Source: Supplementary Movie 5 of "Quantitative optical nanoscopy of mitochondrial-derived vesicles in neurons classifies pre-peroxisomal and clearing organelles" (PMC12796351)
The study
The authors use super-resolution STED microscopy on cultured primary rat hippocampal neurons (5-10 days in vitro) to examine mitochondria and the small structures below 0.086 µm² that they call mitochondrial-derived structures, asking about their size, content, age and origin.

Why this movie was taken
It is a two-colour live STED time-lapse made to view mitochondria and the endoplasmic reticulum (ER) together. No drug treatment is mentioned. Magenta is the mitochondrial outer membrane (Halo tag fused to the OMP25 targeting peptide); cyan is the ER (SNAP tag, SNAP-Sec61β in the methods). The three panels show the same field: left, both colours merged; middle, ER only; right, mitochondria only. A white arrow drawn by the authors in the right panel marks a spot to watch. There are 7 time points, 30 s apart, with the printed clock (min:s) running from 00:00 to 03:00. Scale bar 0.5 µm.

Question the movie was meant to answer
How do the mitochondria, particularly at the arrow, behave over time, and where is the ER relative to them?

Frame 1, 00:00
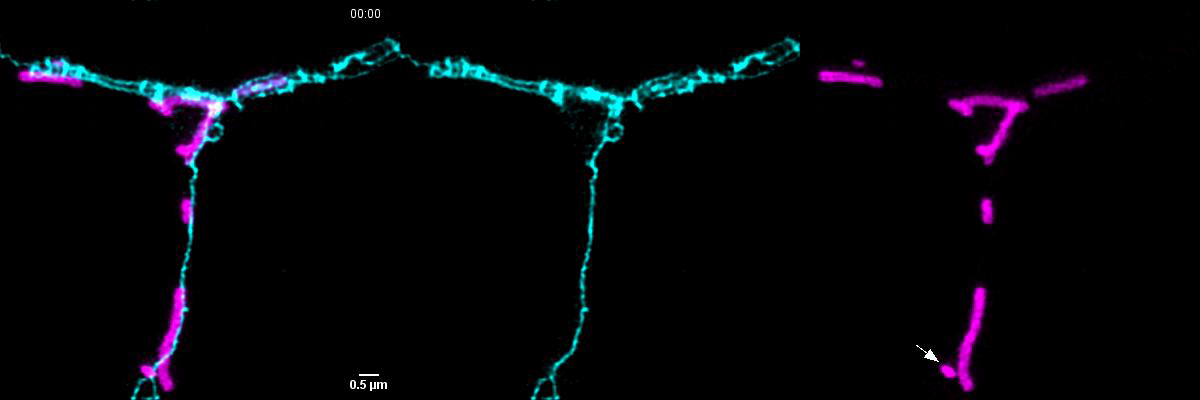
This is a branching stretch of neurite from a cultured hippocampal neuron, where two organelles share a very narrow process. Sec61β marks the ER, which is normally continuous through the neuron and handles calcium and lipids; OMP25 marks the mitochondrial outer membrane. In other cells, ER tubules wrap mitochondria at constriction sites where Drp1 then completes division, and contact sites also pass lipids and calcium. Small outer-membrane bodies could arise by such division or by budding, so the movie asks what one of them does and whether ER is there.

At the start, the ER forms a ladder-like network of tubules in the wider process, but narrows to what looks like a single tubule in the thin branch, with a small loop near the junction. The mitochondria are separate units of very different lengths: a bent one lies in the branch point, a short one sits alone along the thin branch, and a rod of about 2.5 µm lies further down. Most run alongside ER, though proximity at this resolution does not prove tethering. At the arrow, a small outer-membrane body lies against the side of the long rod near its far end, just where the ER tubule crosses and forks. A single time point cannot tell whether it is a bud, a fission product or a visitor.

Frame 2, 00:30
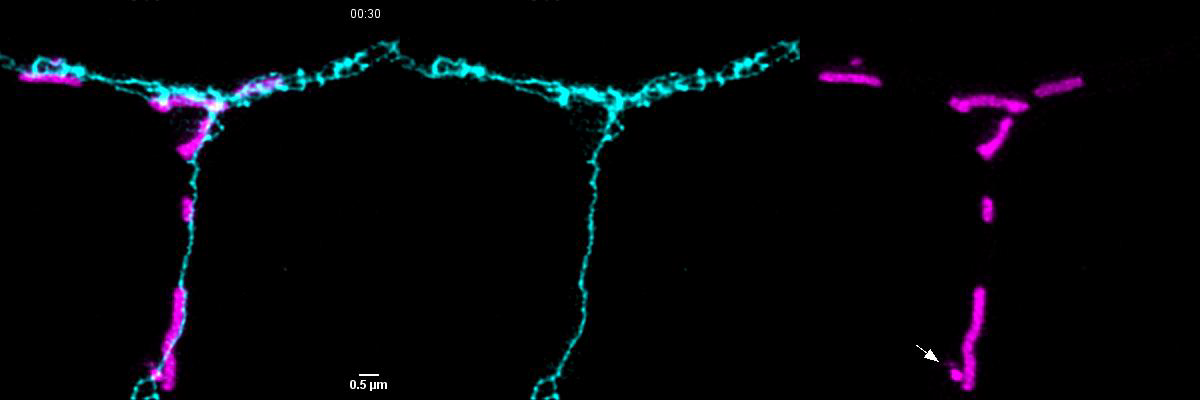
The two limbs of the mitochondrion at the branch point have come apart where they meet. The limb in the thin branch joined the flank of the upper limb about 0.4 µm short of its tip; OMP25 signal at that junction has now fallen to a faint residue across a gap of roughly 0.15 µm. Sec61β-marked ER lies across the gap and was already concentrated at that corner, which fits ER-associated fission, probably completed by Drp1 (not labelled here). Two mitochondria that merely touched, tip against flank, and then slid apart would look similar, and so would a bridge too thin to resolve, so the gap needs to persist.

At the arrow, the small outer-membrane body has moved about 0.2 µm and is pressed closer against the rod. It has changed from an elongated body to a dot, with a fainter speck where its outer end had been. This looks more like local jostling or a change of shape than release, and contact does not show fusion. The ER is remodelling faster than most mitochondria move: the loop by the junction has changed shape and the ladder has rearranged, while the long rod and the short unit have stayed put.

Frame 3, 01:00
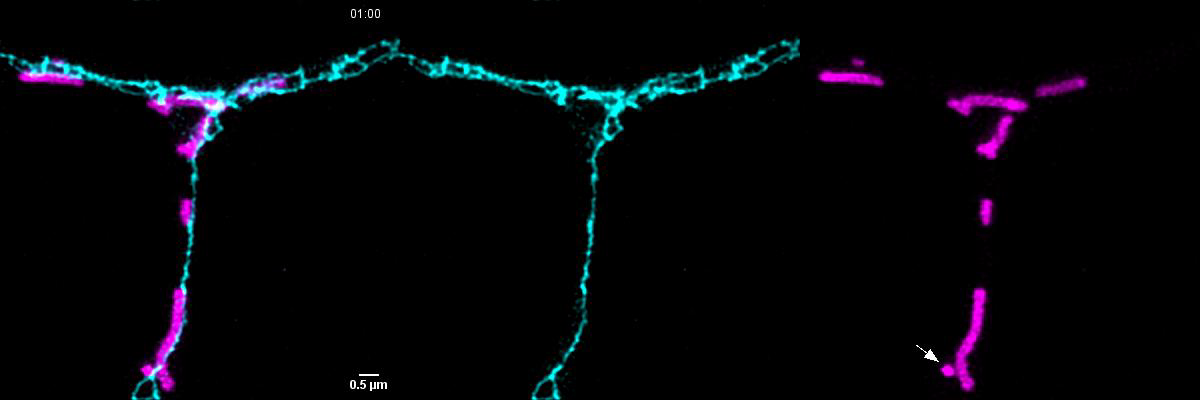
The small outer-membrane body at the arrow is still joined to the long rod at this resolution. It has moved back outward by roughly 0.2 µm and reads as a compact dot, but the rod has bent sharply toward it, so the two moved together and OMP25 signal remains continuous between them, much as at the start. They may be pulling on each other through a short neck, or simply shifting together in a narrow process. The ER tubule still crosses here, just before its fork, and overlaps the junction between them. That would suit ER-assisted separation, but since the body was already present at the start, a visitor resting against the rod fits equally well. The faint speck is no longer separate; it may have merged with the body or left focus.

At the branch point, the OMP25 gap has persisted, which strengthens the case for division. The ER loop just below it has closed into a ring, and the ladder to one side has opened into wider meshes, probably through tubule sliding and fusion. The short mitochondrion in the thin branch remains essentially parked.

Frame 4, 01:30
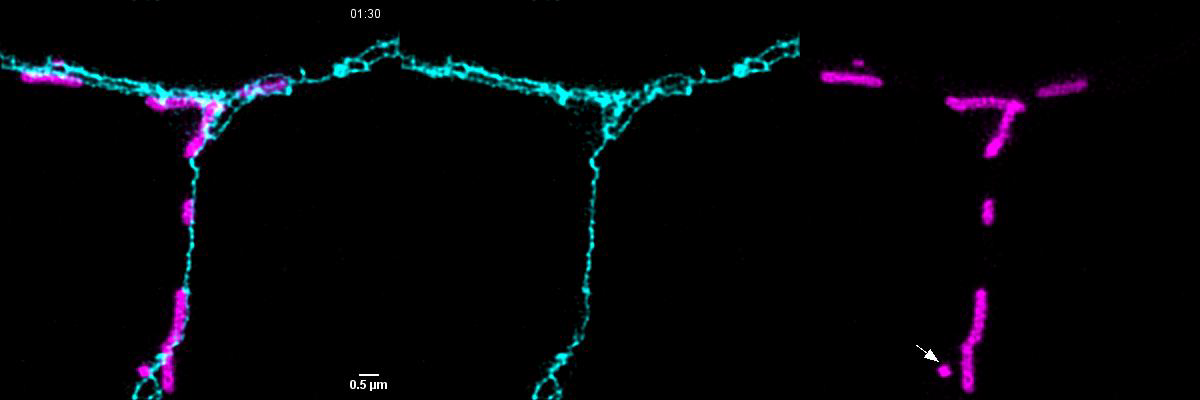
The small outer-membrane body at the arrow has separated from the long rod, and this is the clearest release step so far: the OMP25 link between them is gone and a dark gap of about 0.25 µm has opened. Both partners contribute. The rod straightens away by about 0.15 µm, losing its bend toward the body, while the body moves about 0.1 µm the other way. That looks like a link letting go and the rod relaxing, although independent shifts would look the same. At the same moment Sec61β signal at this site roughly doubles, forming a clump at the edge of the gap with a tubule running through it to the fork. ER is therefore locally rearranged as the two part, without showing that it did the cutting.

At the branch point, OMP25 again runs continuously between the two limbs, so my earlier reading of lasting fission there is weakened: the two pieces either refused, touch again, or stayed joined by a bridge too faint to see. ER contact sites carry both fission and fusion machinery in other cells [PMC9725753], so ER at this corner would suit either. Sharing of a matrix marker would be needed to tell.

The ER ring there has given way to a tubule spanning the corner, and beyond the neighbouring mitochondrion part of the ladder has reduced to one tubule with a short side branch.

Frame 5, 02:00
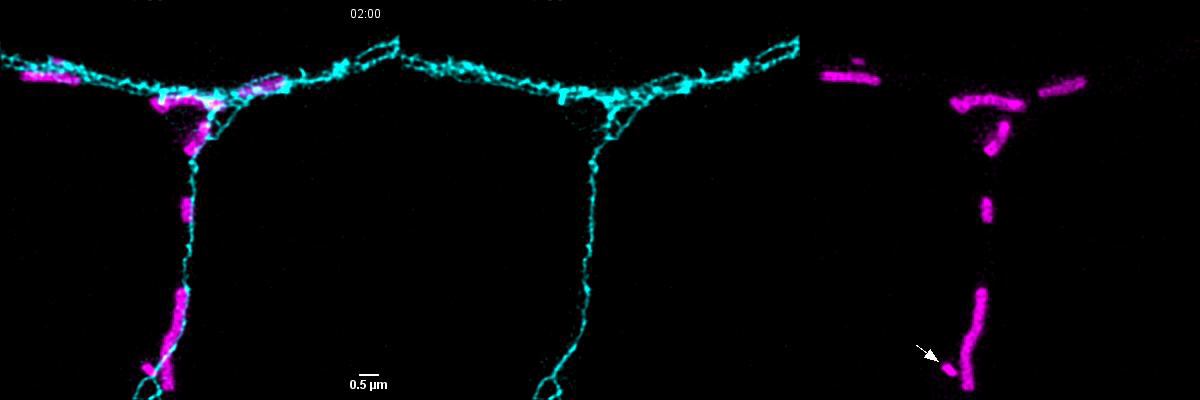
The mitochondrion at the branch point has come apart again, with an OMP25-free gap of roughly 0.25 µm at the corner, the widest so far. One unit lies along the wider process, and a shorter one sits at the mouth of the thin branch. Since the start the junction has gone closed, open, closed, open. That fits two mitochondria that touch or briefly fuse and then part, though a thin bridge that fills and empties is also possible. Sec61β-marked ER occupies the gap, so it is again at the separation site, but ER is so dense at this corner that its presence alone says little about cause.

At the arrow, the small outer-membrane body has stretched from a dot into a short rodlet pointing toward the long mitochondrion, much like its shape at the start. The gap has narrowed to about 0.1 µm or less, with dim OMP25 signal in it. That weakens my picture of a clean release: the body may still be tethered, or be approaching again, and blur between such close membranes could also fill the gap. The ER beside it has simplified from a clump into a straight tubule running into the fork, still passing between the two, and its signal has fallen back to the earlier level. The short mitochondrion in the thin branch stays parked.

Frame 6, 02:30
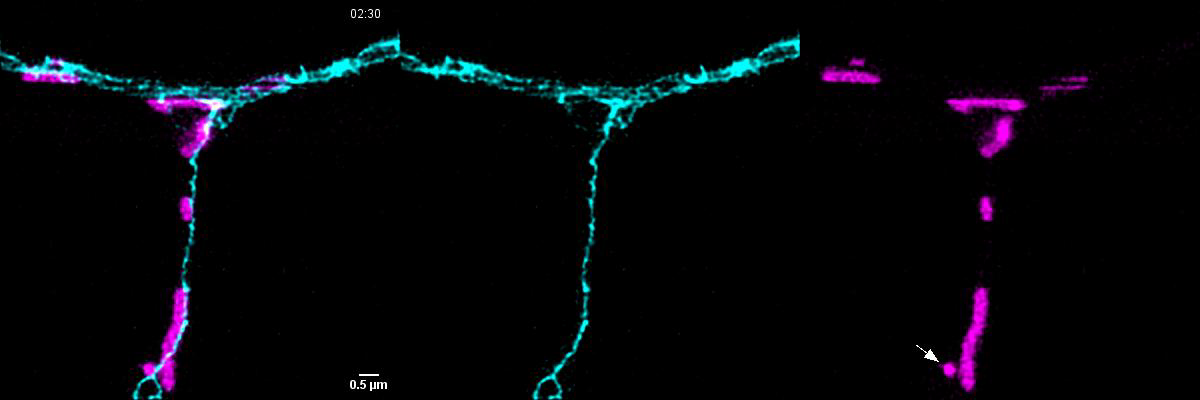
The small outer-membrane body at the arrow has rounded up again, from a short rodlet to a compact dot lying very close to the long rod. The dip between them is less than 0.1 µm wide and still holds dim OMP25 signal, so the two look distinct but not clearly free of each other. The stretch at 02:00 did not lead to visible re-fusion. A thin, changeable tether could explain it, but so could a free body tumbling or being tugged by motors. The ER tubule still passes between them into its fork, so ER stays close through each change of shape.

At the branch point the two mitochondria remain apart, though their ends have drawn closer, which favours separate units that keep meeting. Beside them, the ER loop has contracted.

The mitochondrion in the neighbouring arm now shows two thin parallel OMP25 lines, less than 0.2 µm apart. ER in the same scan lines of both arms also fades, so this is probably one rod interrupted by a brief scan disturbance, not lengthwise splitting. The finer, sparser look of the ER in the wider process deserves the same caution.

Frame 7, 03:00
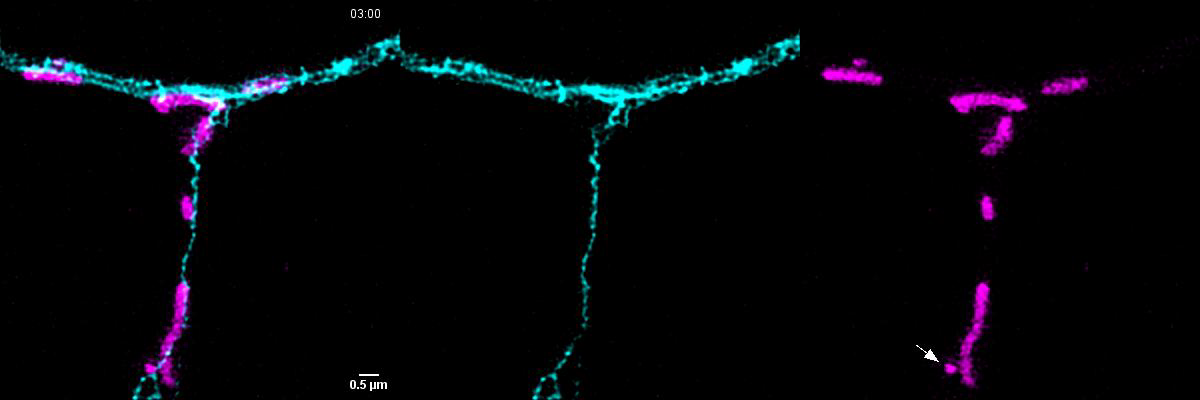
The small outer-membrane body at the arrow ends the movie as a distinct dot still beside the long rod, about 0.1 µm from it with dim OMP25 signal between. It has been a distinct unit since 01:30, yet it has neither visibly re-fused nor travelled away, so it is probably held locally, by a thin tether, by ER or simply by the cramped process. The rod's far half has dimmed, the body looks smaller, and the ER tubule alongside has become faint and broken, including where it passed between them. Both markers fade together here, while mitochondria and ER in the wider process stay bright, so this end of the branch has probably moved out of focus. The broken ER, and the gappy fork beyond, should not be read as ER fragmentation or withdrawal. ER was a close neighbour at every earlier time point, but its role in forming the body remains unproven.

At the branch point the two mitochondria stay apart, with a gap of about 0.1 µm, and ER beside the gap has formed a small polygonal mesh. In the neighbouring arm, the paired OMP25 lines are one patchy rod again, overlapped by ER, which argues against lengthwise splitting.

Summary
Mitochondria and ER share a narrow, branching neurite here. Sec61β-marked ER forms a mesh in the wider process and what looks like a single tubule in the thin branch. OMP25 marks separate mitochondria, most of them alongside ER. The ER was the more dynamic partner: its loop at the junction was a ring at 01:00, a spanning tubule by 01:30 and a small mesh by 03:00. The mitochondria flexed but hardly travelled.

At the arrow, a small outer-membrane body stayed joined to the rod, at this resolution, from 00:00 to 01:00 and was clearly separate at 01:30, across about 0.25 µm. ER signal at that spot roughly doubled in the same frame, then fell back. The body elongated toward the rod at 02:00, rounded up, and stayed within about 0.1 µm of it to 03:00, with dim OMP25 signal between. At the branch point, one apparently continuous mitochondrion parted at 00:30, looked continuous again at 01:30 and was apart from 02:00 onward. That fits division and refusion, or simply repeated contact. In other cells, ER often marks division sites, but Drp1 was not imaged here. By 03:00 both markers fade along the lower thin branch, probably from focus, so late changes there say little.

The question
Partly answered. The arrowed body goes from touching the long rod (00:00 to 01:00) to clearly separate (01:30), and then lies very close but distinct. At roughly 0.3 µm across, about 0.09 µm² at half-maximum, it sits right at the authors' size limit; clipped display brightness prevents a firmer call. ER crosses beside the body and runs through the gap as it opens, and it also lies at the branch-point gap.

The authors caption this as ER delimiting the site of a lateral vesicle release. The movie shows separation, ER proximity and a brief local gathering of ER, but not origin or mechanism. The body was already present at 00:00, so it may be a bud, a fission product or a visitor. ER is also hard to avoid in such a thin process, so its presence does not show that it caused the separation.

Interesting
First, the branch-point mitochondria go closed, open, closed, open within two minutes, one end meeting the other's flank. This could be transient "kiss-and-run" fusion that exchanges contents, or mere touching. In HeLa cells, paired fusion and fission can occur within a minute [PMC3359327], and ER contact sites carry both machineries [PMC9725753]. I am moderately sure of the gaps and unsure about fusion. Photoactivating a matrix fluorophore in one unit would show whether contents pass.

Second, an unarrowed small outer-membrane body stays about 0.4 µm (centre to centreline) from the mitochondrion at the far end of the wider process, in ER-rich surroundings, and lies slightly closer at 02:30 and 03:00. Small bodies may commonly be held near mitochondria. I am confident it persists, but not that it is tethered. Longer 3D imaging with a matrix marker and a contact-site reporter, plus tether knockdown, could test this.

Third, the short mitochondrion in the thin branch stays within about 0.1 µm of its place while ER remodels elsewhere, and the other mitochondria are parked too. They may be anchored, for example by syntaphilin, which immobilises mitochondria in axons [PMC4930613], though this movie does not say whether the process is an axon; or they may simply be paused. The immobility over three minutes is clear; the cause is a guess. Longer tracking with and without syntaphilin would separate these.

